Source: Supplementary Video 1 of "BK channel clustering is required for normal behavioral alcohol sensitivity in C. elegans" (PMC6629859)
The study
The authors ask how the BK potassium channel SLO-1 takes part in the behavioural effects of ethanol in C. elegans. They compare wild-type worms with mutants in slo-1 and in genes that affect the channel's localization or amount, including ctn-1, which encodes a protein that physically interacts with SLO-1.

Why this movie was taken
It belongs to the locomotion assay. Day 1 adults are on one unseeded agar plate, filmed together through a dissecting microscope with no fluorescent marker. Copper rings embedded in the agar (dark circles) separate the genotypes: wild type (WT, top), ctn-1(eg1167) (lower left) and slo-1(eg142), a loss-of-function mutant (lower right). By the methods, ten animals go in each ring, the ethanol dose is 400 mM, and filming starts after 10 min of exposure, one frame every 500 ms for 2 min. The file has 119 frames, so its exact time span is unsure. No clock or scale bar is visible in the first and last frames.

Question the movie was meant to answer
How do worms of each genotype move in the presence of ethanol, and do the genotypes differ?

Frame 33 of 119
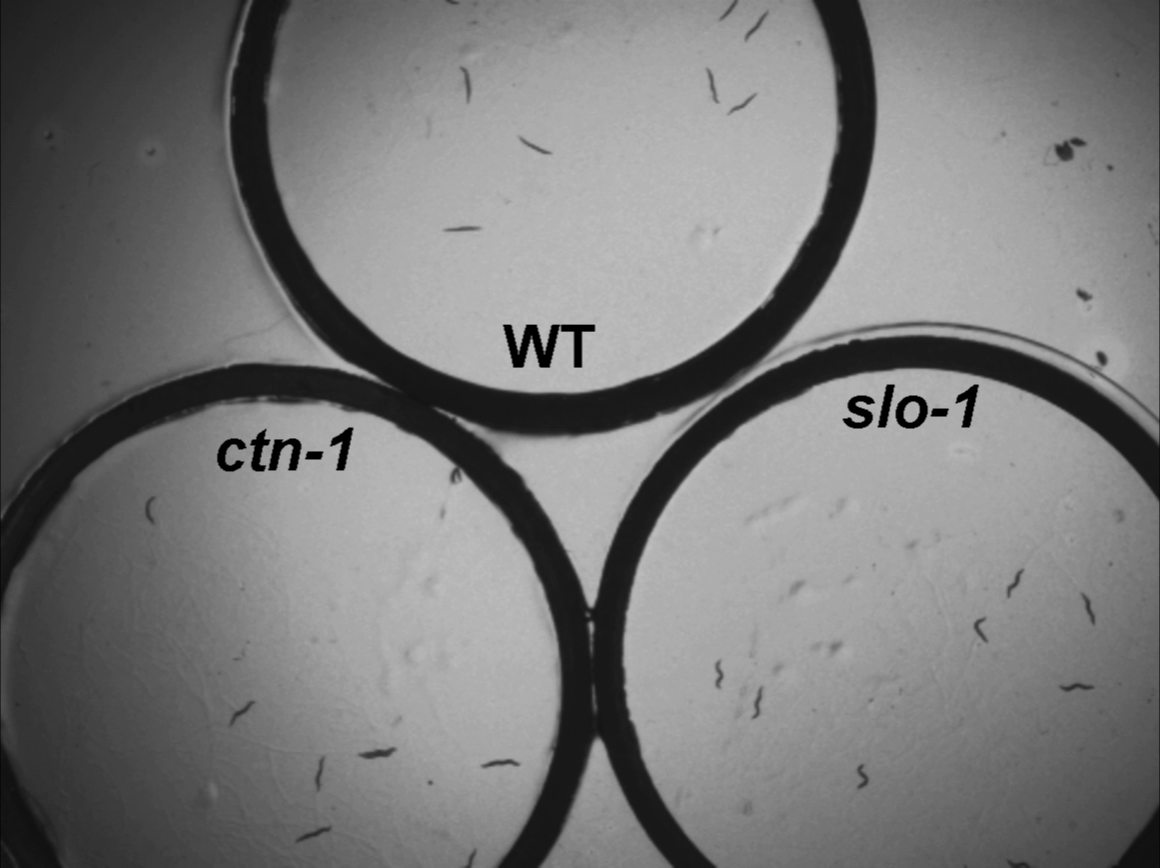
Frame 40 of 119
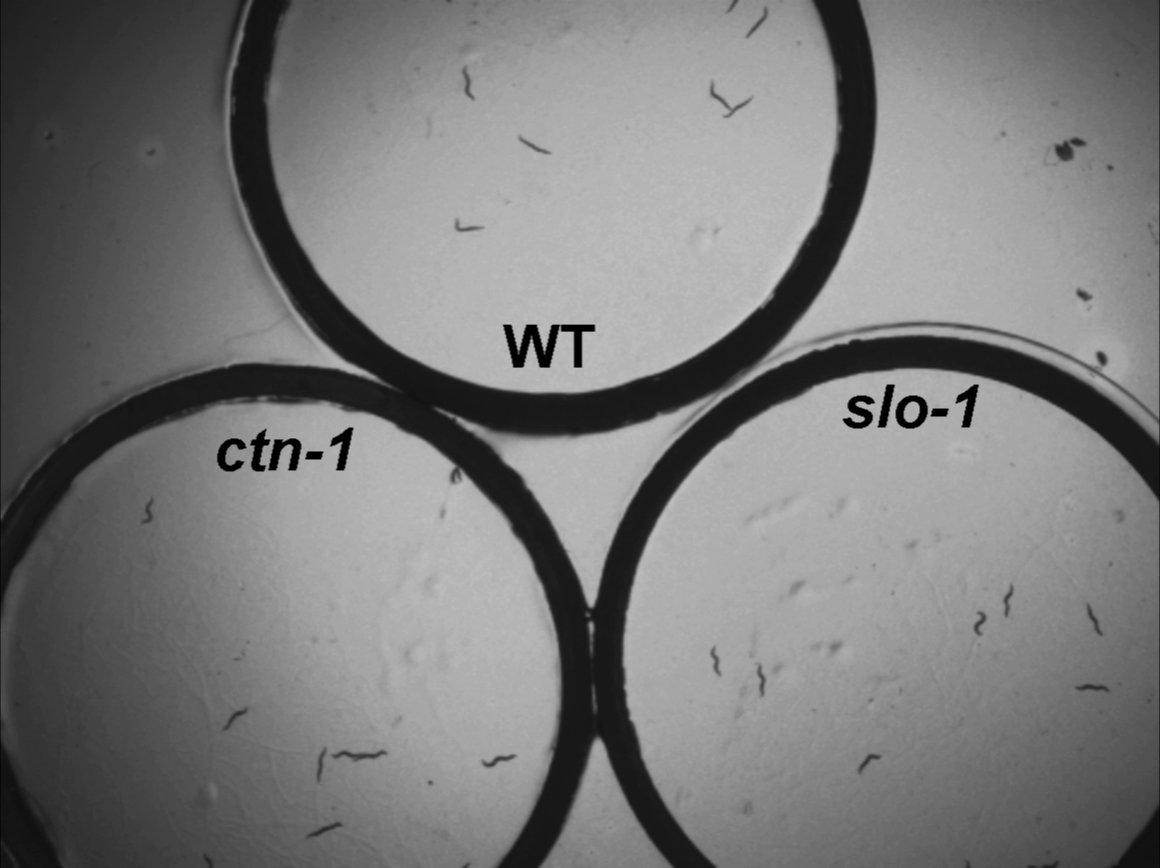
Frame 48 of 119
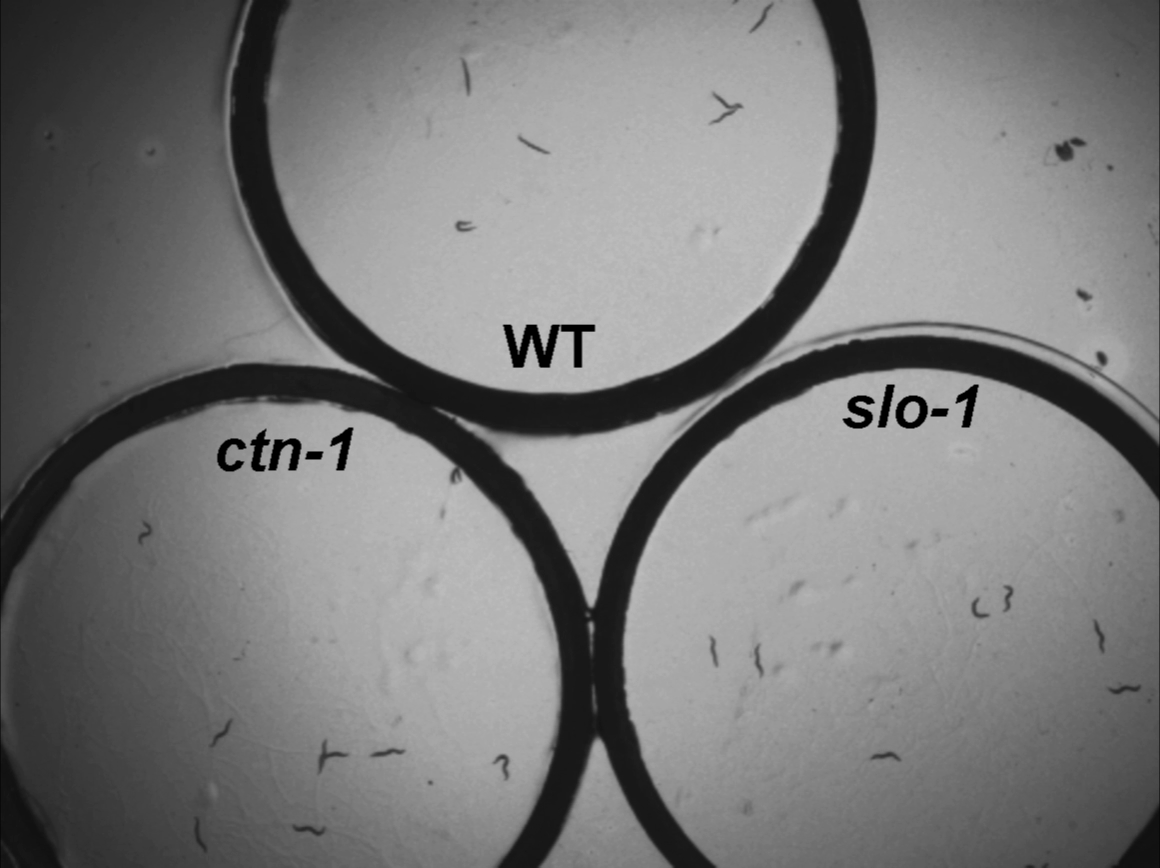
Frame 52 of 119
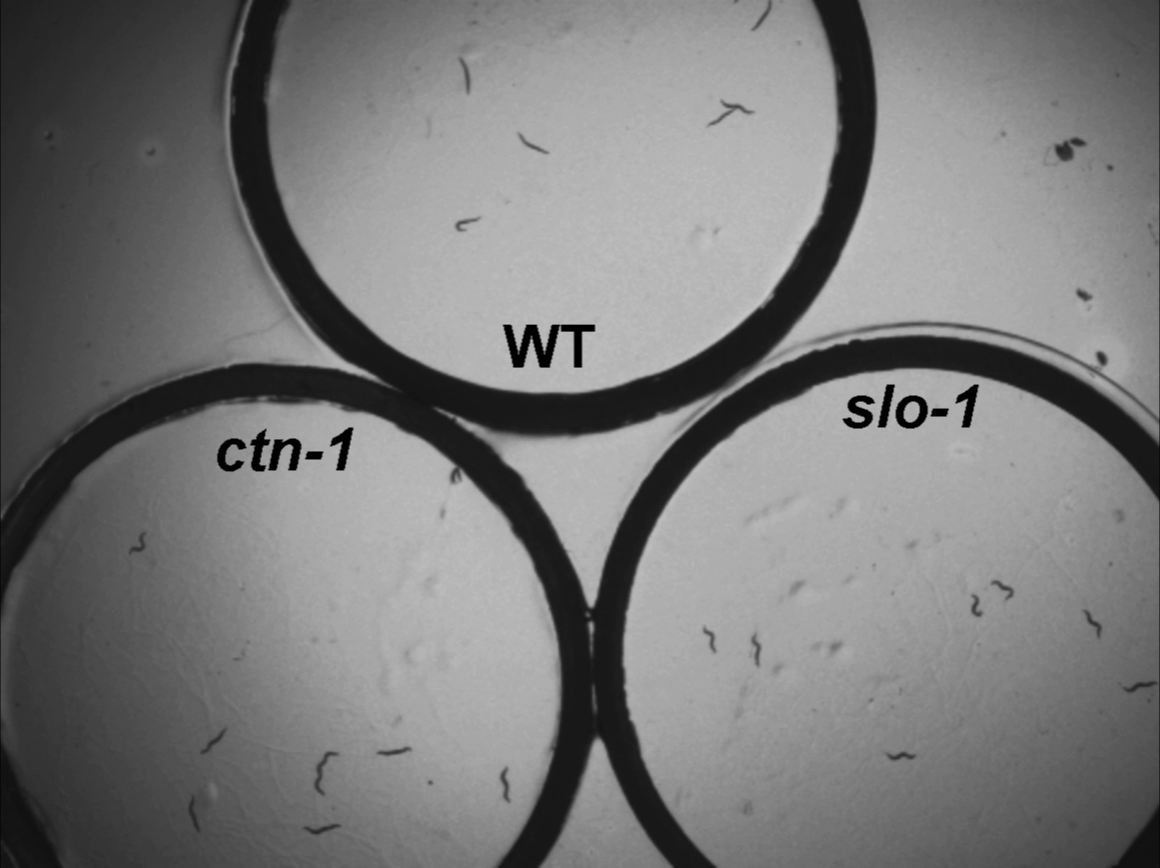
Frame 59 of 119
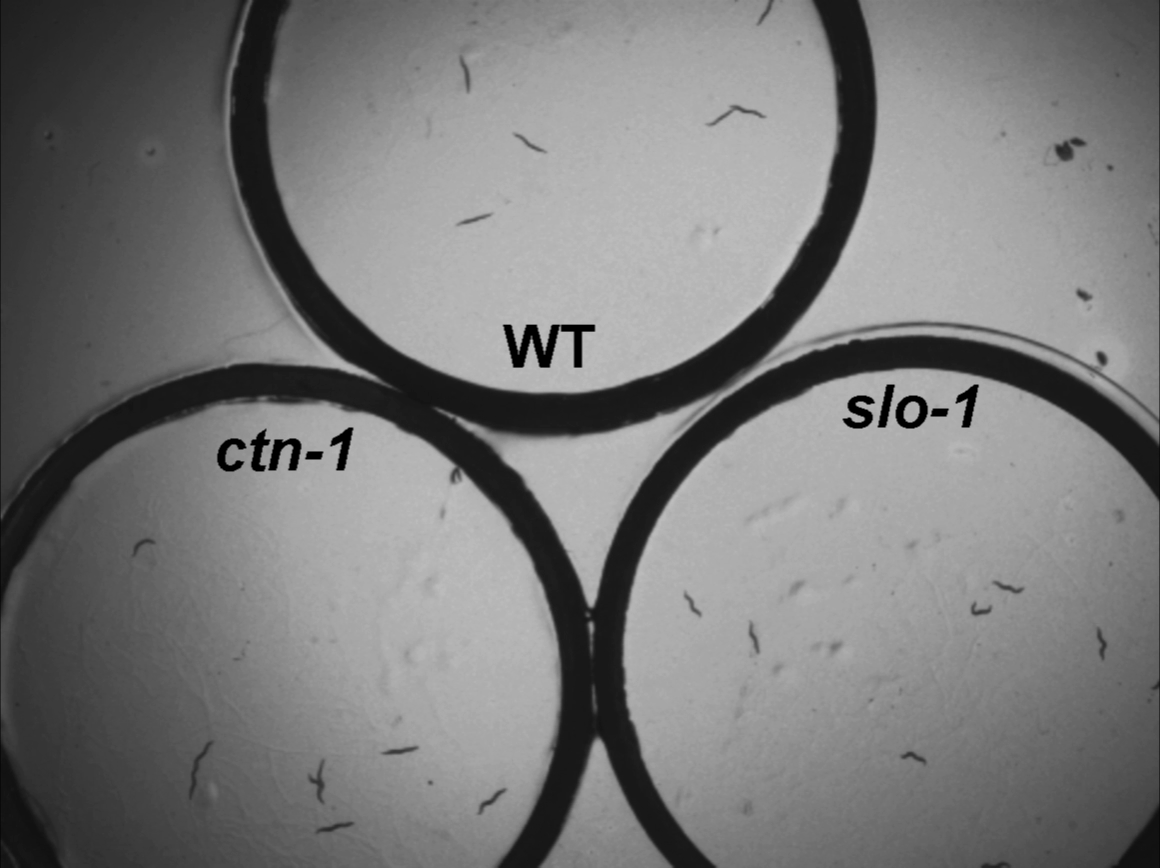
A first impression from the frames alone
Ethanol-treated wild type may run the whole turning programme in slow motion instead of losing steps from it. Seen: the wild-type worm slips back, bends its leading end, folds into a U, threads through the bend and straightens facing nearly the opposite way, over about 20 frames. Mutant hook turns take roughly 2 to 6 frames. The notes' typical crawling speeds (0.04 against 0.12 to 0.16 body lengths per nominal second) differ by a similar order. Inference: one common slowing of the rhythm, with sequence and bend depth kept, could explain both slow turns and slow crawling. That differs from a block of bend propagation or of muscle contraction. The speed ratio does not depend on the uncertain frame interval.

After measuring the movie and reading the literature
Drunk worm's slow turn: uniform slow motion unsupported
One alcohol-treated normal worm (1 of 9 tracked path pieces) completes a full reverse-and-turn over about 23 frames, but it includes an abandoned first attempt, body bends while crawling are only about half as deep as in resistant mutants, and crawling is slowed more than backing up or bending, so simple slow motion with nothing else changed does not fit.

Limits first. The paper offers no untreated locomotion movie, dose series or calcium imaging, so cause and mechanism are untested, and there is one full wild-type turn to judge.

A worm that backs up and turns normally runs through reversal, head bend, deep fold and exit. The first reader proposed that alcohol-treated wild type plays this sequence in slow motion with bend depth kept.

The turn is real. The lowest wild-type worm slips back at frames 34-37, folds into a U and leaves nearly the opposite way by frame 57, with no drift or repeated frame. Frame 1 belongs after frame 119. But the first head bend, frames 38-43, is withdrawn and a second succeeds, so the length holds two attempts. Strong folding lasts 7 frames; wild-type folds last 3, 7 and 1 frames, 8 ctn-1 folds 1-10 and 15 slo-1 folds 1-8. The long turn is on the slow side, but groups overlap.

Is there one slowing factor? Against it: wild-type midbody bends are about half as deep as in the mutants; mean speed differs 2.5-3.8 fold but amplitude-scaled bending rate only 1.1-1.8 fold. In the turning worm, crawling is roughly 6-13 times slower than mutant crawling, whereas its slip back, 0.084 body lengths per frame, is about 1.8 times slower than mutant reversals (0.15). For it: end and midbody swings slow alike once scaled for amplitude, which overturned my own earlier reading that the head is spared; and 2 of 3 wild-type slips are slower than mutant reversals, with 1 faster (0.199). A common slowing of rhythm is thus possible, but not with depth kept and not as the whole account.

The source paper shows the speed difference (Figs 1A, 4E) and the flattened wild-type posture (Fig. 1B); I found no turn timing in the text passages, these figures or the supplement. Shallower, fewer bends in wild type than in slo-1 at 400 mM are known (PMC7877767), as are raised tap-reversal speed (PMC12157217) and unpropagated head bends in liquid (PMC3969370). Only the timing of one turn is left as new.

Conclusion: a preserved turn in one animal, moderately slower bending and shallower crawling across the wild-type tracks of this movie. Uniform slow motion with kept depth is not supported. Fast filming of treated and untreated wild type and slo-1, scoring each phase, would decide it.

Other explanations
1. One common slowing with sequence and bend depth kept (first reader). For: the whole sequence appears; the final U is deep (0.50 of straight); end and midbody swings slow alike after amplitude scaling; 2 of 3 WT slips are slower than mutant reversals. Against: crawling bends are about half as deep, speed falls more than swing rate, 1 of 3 slips is at mutant reversal speed, 1 WT hook exit takes 3 frames. About 15%. A common slowing of rhythm WITHOUT kept depth is not excluded and is part of the explanation kept.
2. Motor-state-specific sparing: reversals and turn exits untouched. For: WT35 slip 0.199 and WT4 exit 0.127 L/frame. Against: WT7 0.084 and WT3 0.053 are below mutant reversals. About 15%.
3. Ordinary turn variability in one worm, nothing special about the long turn. For: slo-1 track 22 folds repeatedly over frames 22-59. Cannot be excluded without untreated worms; about 9% as a complete account.
4. Pixel artefact at frames 34-59: about 1%.

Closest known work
Nearest: PMC7877767 (passages opened): at 400 mM on plates slo-1 mutants show more and deeper body bends than WT, and dop-2 mutants flatten posteriorly. Same: fewer and shallower WT bends. Differs: about 2 h exposure, no turn phases seen.
PMC12157217 (passages opened): 400 mM ethanol lowers tap-reversal probability and duration but INCREASES reversal speed. Agrees with 1 of my 3 WT slips and not clearly with the other 2; tap-evoked and compared with untreated WT, which I lack.
PMC3969370 (passages opened): most head bends fail to propagate in ethanol, in liquid. The withdrawn head bend here is one possible agar example.
PMC2862703 (passages opened): reversal and omega-turn frequency, mainly withdrawal; acute ethanol did not change reversal frequency.
PMC11478065 (only abstract returned): ethanol impairs speed and bending amplitude.
PMC5030097: omega turns without ethanol, no useful duration retrieved.
Left as new: only the frame-by-frame timing of one spontaneous WT turn on ethanol; searches in checks showed no abstract timing turn phases under ethanol.

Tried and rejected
Head-spared/body-slowed gradient (my first draft): rejected; it disappears with amplitude-scaled thresholds and at 8 and 12 degrees. 'WT reversals as fast as mutant crawling' is true for the turning worm but the fair comparison is mutant reversals, and 2 of 3 are slower. End-to-end ratio failed on the fused U, replaced by major-axis length, which finds that U. A check and the second half of a check crashed; completed in checks. First crop missed the worm. A check lost WT track 1 at the frame edge and WT track 2 was partly cut. Mann-Whitney p values treat fragments as independent and are descriptive, and those for midbody swings use the fixed threshold now known to be biased.

